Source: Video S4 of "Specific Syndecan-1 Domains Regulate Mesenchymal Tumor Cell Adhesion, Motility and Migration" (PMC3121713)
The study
The authors stably express full-length syndecan-1 (a transmembrane proteoglycan) or truncated variants, fused to EGFP, in two human mesenchymal tumor cell lines with low endogenous syndecan-1, and test adhesion, chemotaxis, random movement and wound closure.

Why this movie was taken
It is the representative random movement recording of B6FS human fibrosarcoma cells carrying the 78/EGFP construct, which lacks the extracellular domain except for the short DRKE sequence next to the membrane. Companion movies show the EGFP control and the other constructs. Cells were seeded in a glass-bottom 12-well plate, incubated for 6 h at 37°C, then imaged in normal culture conditions with a 10x dry objective, one frame every 15 min over 16 h (65 frames). Single panel, greyscale image that appears to be transmitted light; no fluorescence is shown, so EGFP is not visible. No clock or scale bar is printed.

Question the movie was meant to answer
How do individual cells carrying this construct move over time, in total path length and in final displacement from their starting point?

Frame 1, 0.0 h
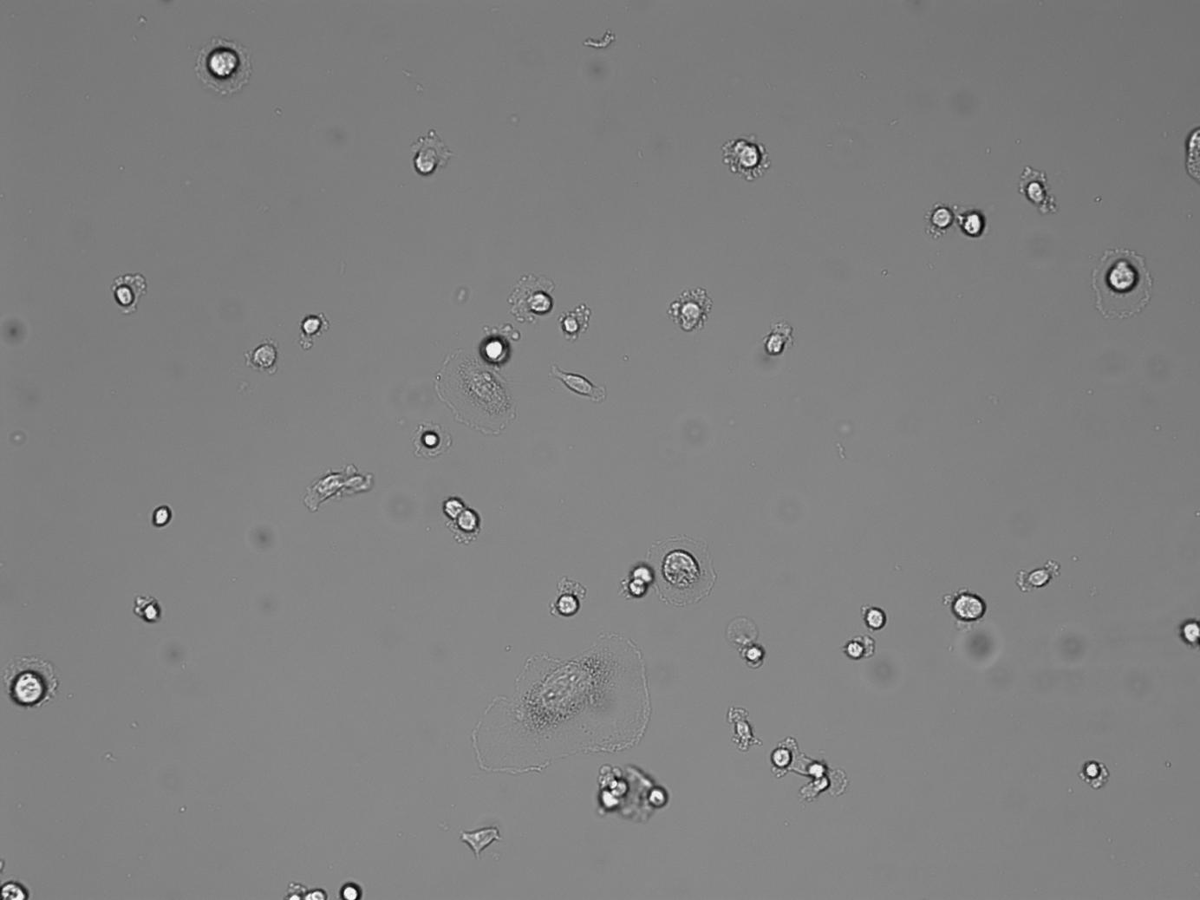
These are human B6FS fibrosarcoma cells, mesenchymal tumor cells that crawl individually. They normally push out actin-driven lamellipodia, grip the substrate through integrin adhesions and retract the rear by actomyosin contraction. Full-length syndecan-1 adds an extracellular domain whose heparan sulfate chains bind matrix and growth factors. The 78/EGFP construct has lost that domain except DRKE, so it should carry no such chains, while its transmembrane and cytoplasmic parts could still engage partners in the membrane and cytoskeleton. With no imposed gradient, the experiment asks how far each cell travels and how much of that path becomes net displacement, which depends on how long it keeps one front.

Six hours after plating, adhesion is under way but very uneven. Most cells are still thick, refractile, rounded bodies, many with a scalloped fringe of ruffles or blebs around all or one side, so few have a clear front and rear. A few are elongated or angular, a shape closer to that of migrating cells. Two are widely flattened, the larger with a very broad, thin lamella around a granular centre; it may be polyploid. Cells are sparse, so most have free space, though some touch in pairs or small clusters. One still frame cannot show movement or which round cells are viable.

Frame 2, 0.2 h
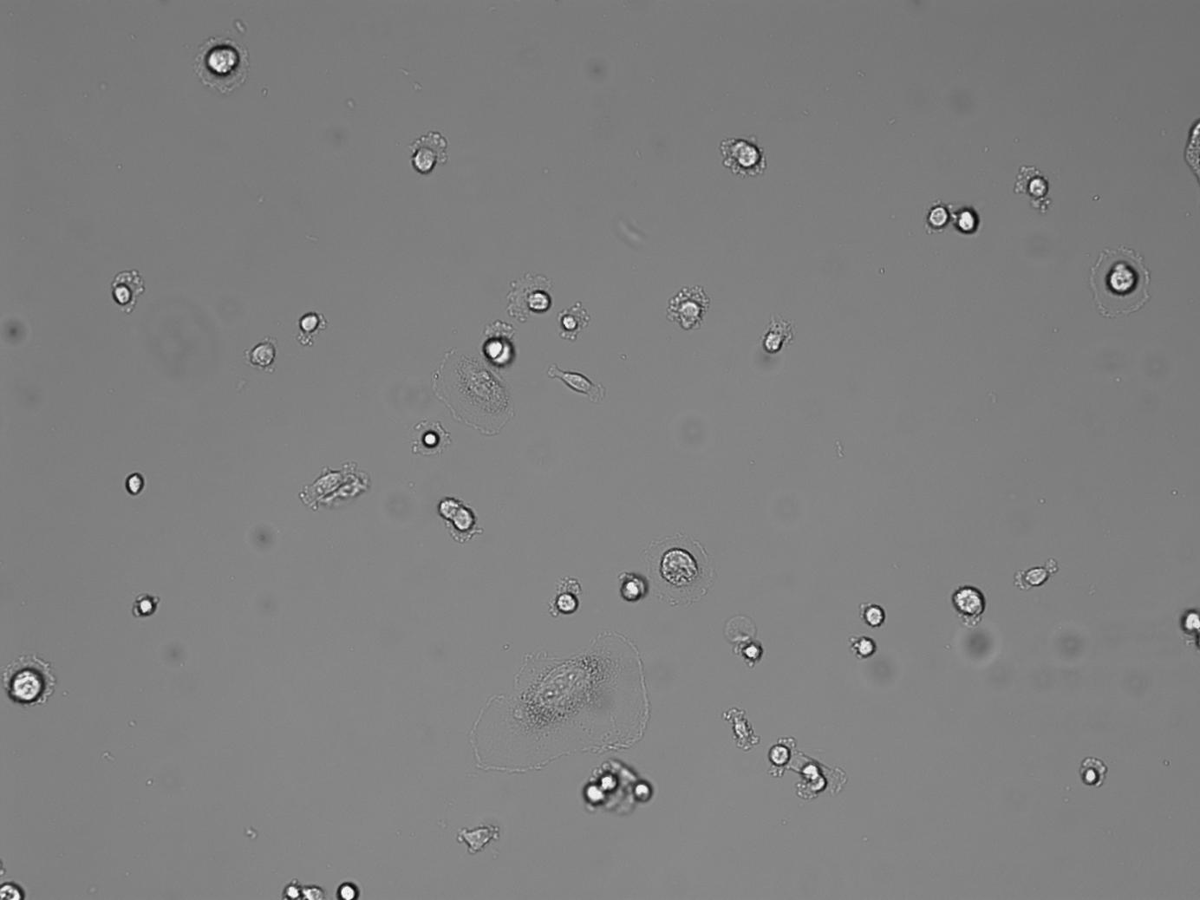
Over these 15 minutes the cells keep reworking their edges but barely travel. The scalloped fringes on many rounded cells have changed outline while the cell bodies stay within a fraction of a diameter of where they were, apart from a slight stage shift shared by the whole field. Actin protrusion or blebbing is therefore probably active, but the protrusions are not yet held by adhesions on one side long enough to pull the body forward. The two widely flattened cells keep nearly the same outline, as expected if they are firmly attached.

One small round cell without a visible fringe, on the left, is the exception, having moved about two of its own diameters. That is fast for fibrosarcoma crawling and it shows no leading edge, so it probably rolled or drifted while loosely attached. The pair beside the large round cell and the out-of-focus clump near the giant cell also rearranged, probably through weak attachment too. Such shifts would inflate measured path length without being migration.

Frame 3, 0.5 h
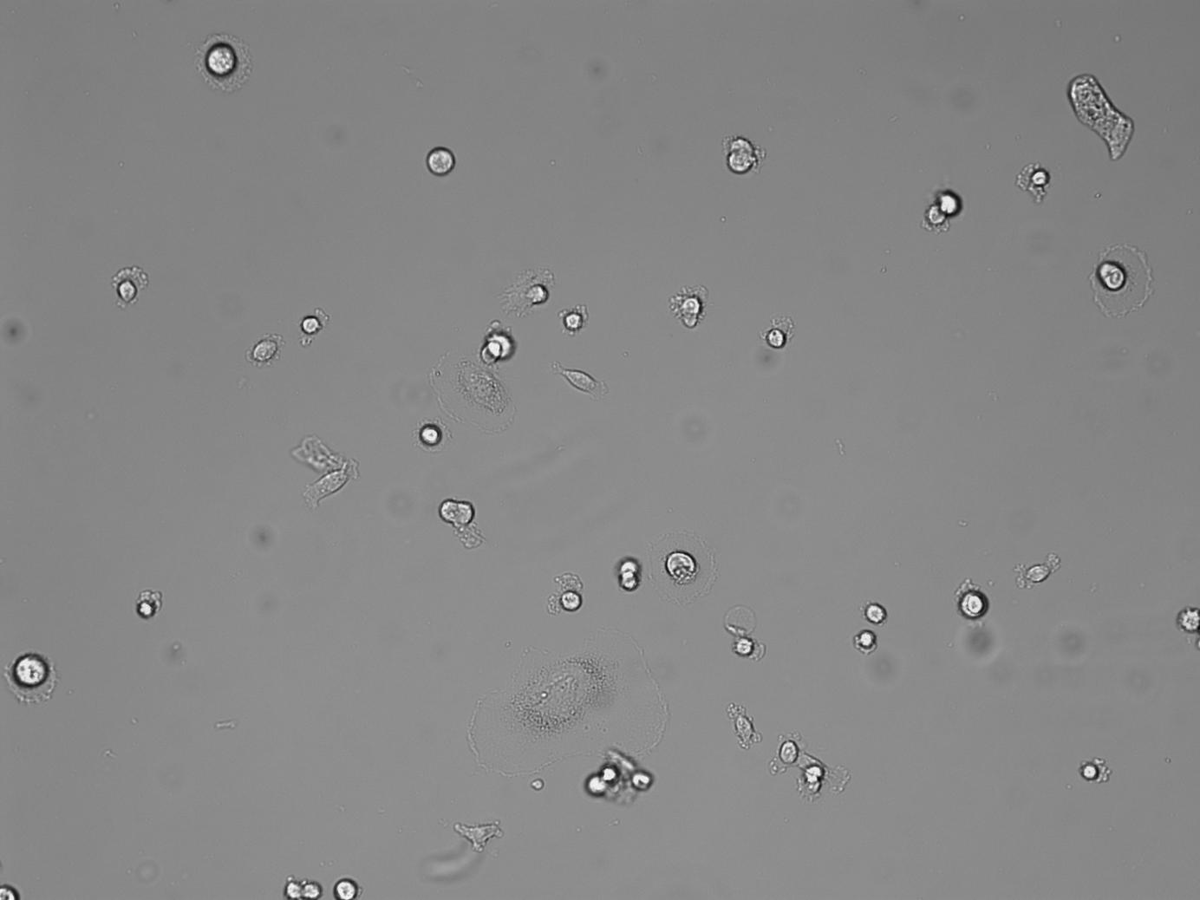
Cells are now diverging: some gain polarity while others lose what little spread they had. The two cells lying side by side left of centre have splayed into a V, still touching at one end. One is in focus, smooth and spread along a clear axis; the other is a crinkled, slightly out-of-focus sheet with no distinct body, so it has more likely peeled up and swung around the contact than crawled along an axis of its own. Several rounded cells now carry their fringe mainly on one side, an early asymmetry that may precede a leading edge. The giant cell's lamella has smoothed its notches and advanced at the right margin, so it is still spreading, and its outline is less fixed than I implied earlier.

A fringed cell in the upper field has drawn in and become a smooth sphere, through adhesion loss or perhaps mitotic rounding. The fringeless cell at left has vanished, supporting loose attachment. A large elongated cell has entered from the right edge, covering more than its own length in one interval; that is fast for crawling, so drift or weak attachment is possible despite its shape.

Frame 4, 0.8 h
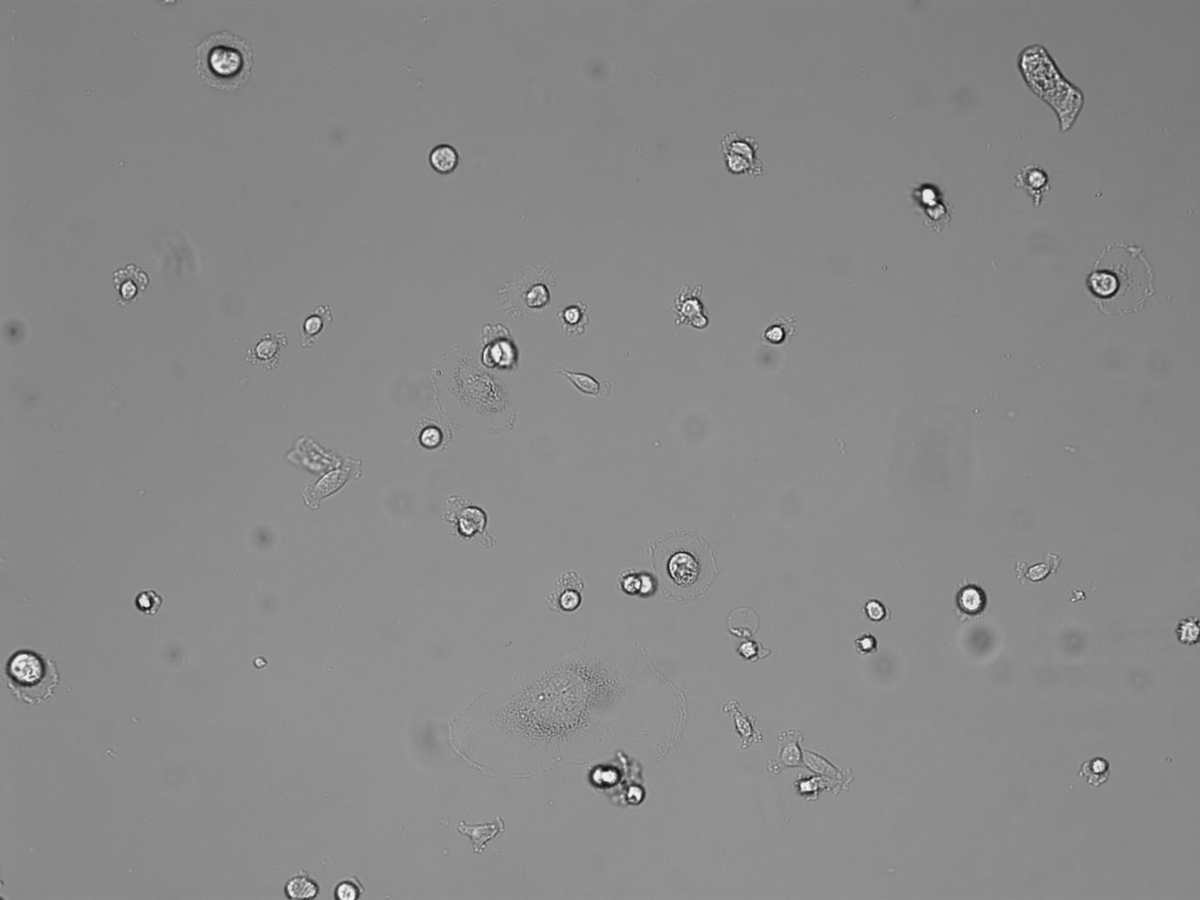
Some cells are now converting radial spreading into polarity, though most have still not moved off. The clearest is the widely spread cell near the right edge: its lamella had surrounded the body, but the near margin has drawn in and the thick body now sits at one edge, with the lamella and a small ruffle on the other side. Probably contractility has won on one flank while actin protrusion persists opposite, but no net travel has followed yet. The giant cell does the reverse, advancing both ends of its lamella, so it gains area without displacement.

The large elongated cell has moved about half its length further, continuing inward, blunt end first with the tapered end trailing. That orientation and persistence make crawling more plausible than my last note allowed, but its almost unchanged outline still permits passive drift.

Paired round cells have swivelled around each other, probably through loose attachment. The smooth sphere in the upper field remains round and undivided, so mitosis remains unproven.

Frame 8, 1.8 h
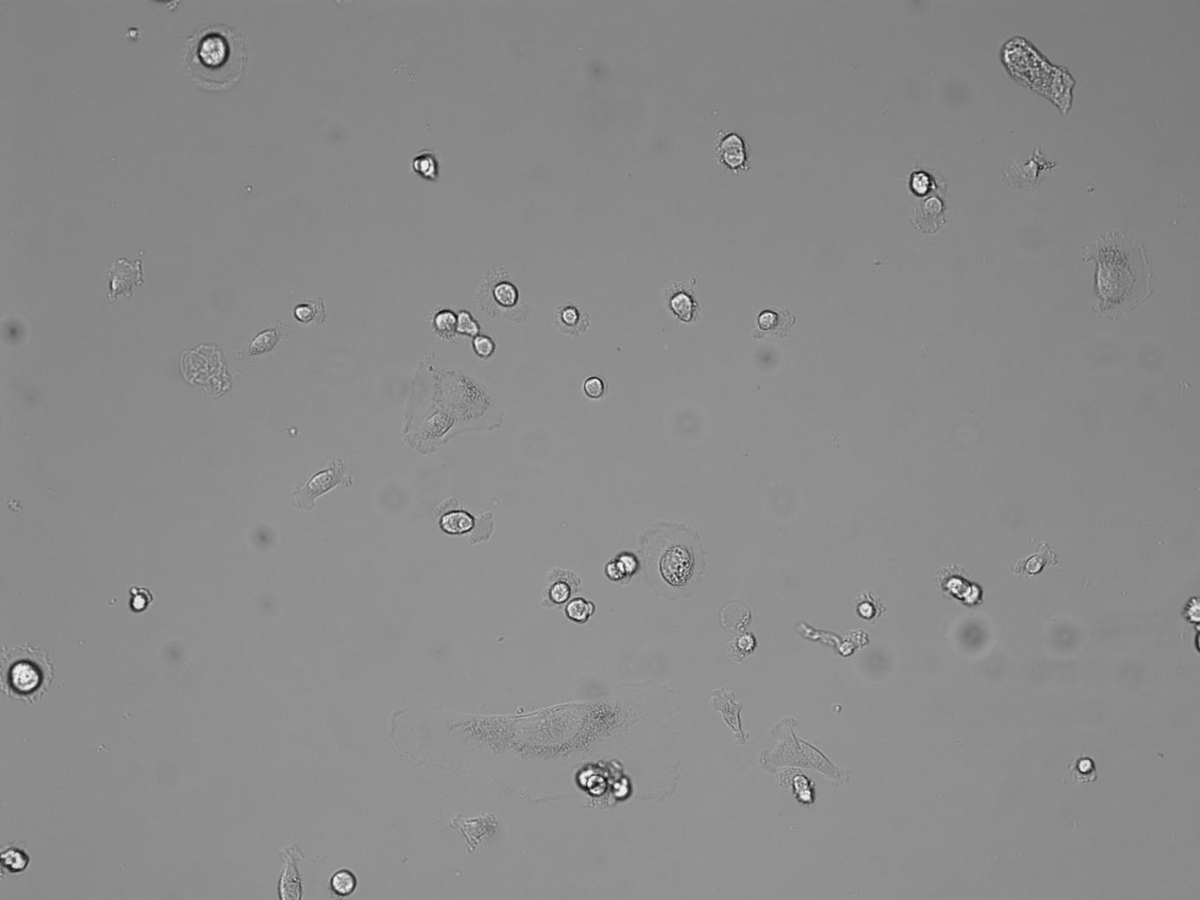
Attachment is giving way to firm spreading, and internal tension now shapes the cells. The giant cell's upper margin has drawn into a taut, slightly concave edge while its body stretches lengthwise, as expected if actomyosin pulls between adhesions at its ends. The spread cell near the right edge has flattened its thick body into the lamella, so its earlier asymmetry was not yet a stable rear. Another round cell has flattened against the mid-sized spread cell.

Two cells divide. The smooth upper sphere pinches into a dumbbell at 1.0 h and is two equal cells at 1.2 h, so its rounding was mitotic. A bright round cell at right is also two touching cells by 1.2 h.

The V-shaped pair separated: the crinkled member moved two to three cell lengths up and left while its partner stayed put. It turned as it went, stayed slightly out of focus and showed no steady front, so it is probably a loose cell or cell remnant carried by the medium, not a crawling cell. The large elongated cell nearly stalled, which weakens my crawling reading of its entry. The tapered central cell retracted into a sphere, so polarity remains reversible.

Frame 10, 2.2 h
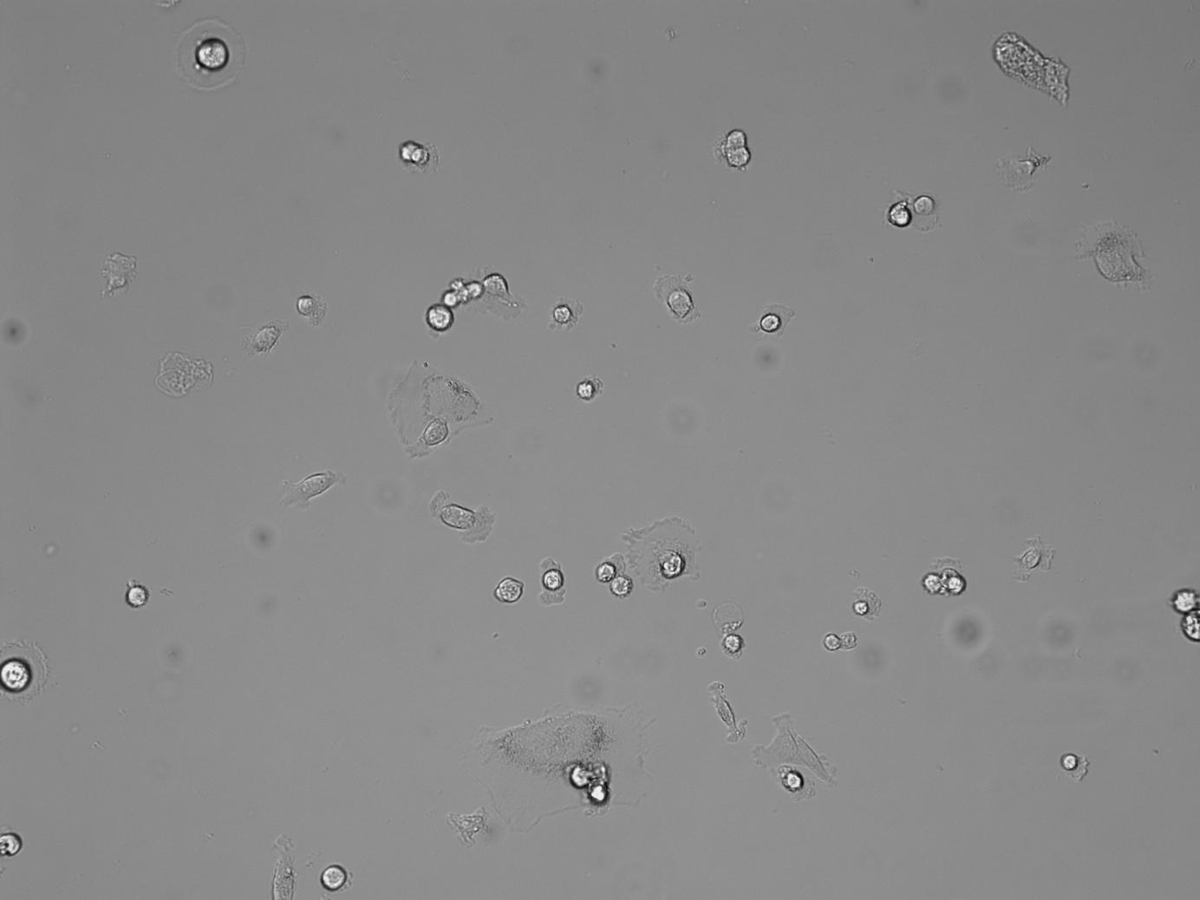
The giant cell has released the tension it was building. It kept its long, drawn-out end for the first 15 minutes, then pulled it in within the next interval, leaving a shorter, broader body and a ragged margin. That timing suggests end adhesions failing under actomyosin pull, with the opposite side holding. This resembles tail retraction, though one recoil does not make it a migrating cell.

Smaller cells are choosing axes. The spread cell beside the small round pair has turned its even lamella into a jagged, one-sided sheet with the body near the opposite edge, a possible front and rear. The two-lobed cell left of centre and the thin spindle right of the giant cell each protrude at both ends, so opposing fronts probably cancel and net travel is small.

The tubular cell right of centre collapsed into a small rounded body within one interval. A round cell in the lower middle slid around its neighbour and separated, without a visible lamella. It is probably the loose cell that appeared right of the giant at 1.2 h and has since gone some ten of its diameters left and up, pausing where it touched other cells. The crinkled V-pair member goes the same way, so a slow current probably carries both.

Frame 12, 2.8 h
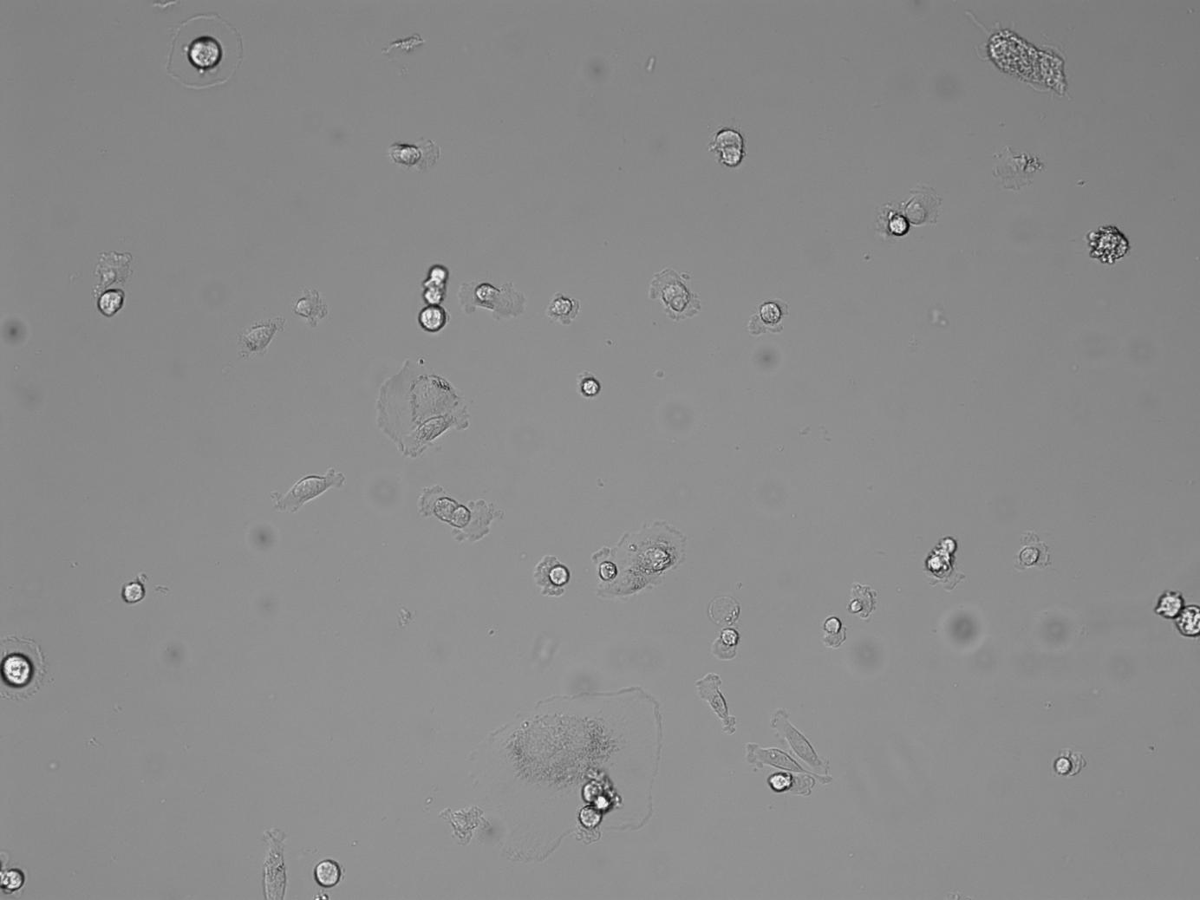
The giant cell has recovered from its recoil: its ragged, fibre-lined margin gave way to a smooth, broad lamella within 15 minutes and widened further. Its nucleus now lies about one nuclear length from where it started, toward the loose clump, so its pulling and protruding phases do add up to slow travel. The spread cell near the right edge does the opposite. It kept its lamella for 15 minutes, then collapsed into a rounded, knobbly body; detachment, blebbing death or mitotic rounding are all possible.

Below centre right, one broad sheet resolved into two slender cells lying side by side, probably neighbours separating or recent daughters. The two-lobed cell left of centre now shows two bodies, so my single-cell, opposing-fronts reading may be wrong. The jagged spread cell lost its one-sided form as a round neighbour flattened against it.

At left, the crinkled V-pair member disappeared. The round cell that appeared beside the angular cell is probably the loose one from the lower middle: it touched the other V member at 2.5 h, then jumped some ten of its own diameters up and left in 15 minutes. No crawling cell moves that fast, so this is passive transport, and linking the two into one track would be an error.

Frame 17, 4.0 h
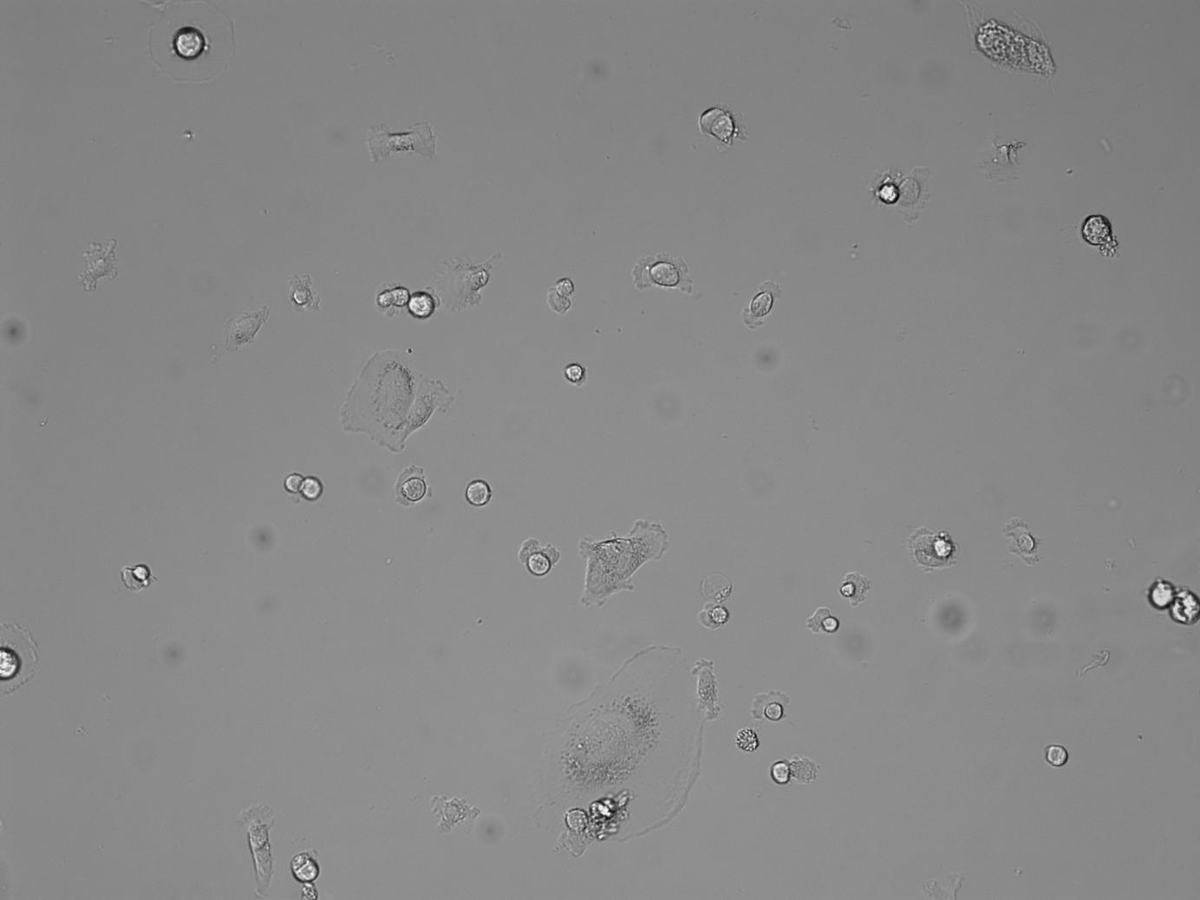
Division now clearly adds to the shape changes. The spindle cell below the mid-sized spread cell rounded up by 3.2 h, stayed a smooth sphere and became two equal, touching spheres at 4.0 h, as expected for mitotic rounding and cytokinesis. Its track should split here.

The two slender cells right of the giant cell also rounded, one after the other. The first regained a fringe, so it still adheres; the second became a blebbed sphere, either still rounding or dying. The cell that collapsed near the right edge is now an undivided sphere trailing a cluster of small fragments, which makes blebbing death the likeliest reading.

The giant cell turns and travels faster: its nucleus moved most of a nuclear length toward the spindle cell, its lamella advanced that way and the opposite side withdrew. Front adhesions probably held as rear ones released. The spindle touched this lamella and aligned along its edge, perhaps through contact guidance.

The two-lobed cell split into a fringed cell and a sphere, confirming two cells. At left, the loose round cell drifted off, leaving the angular cell in place.

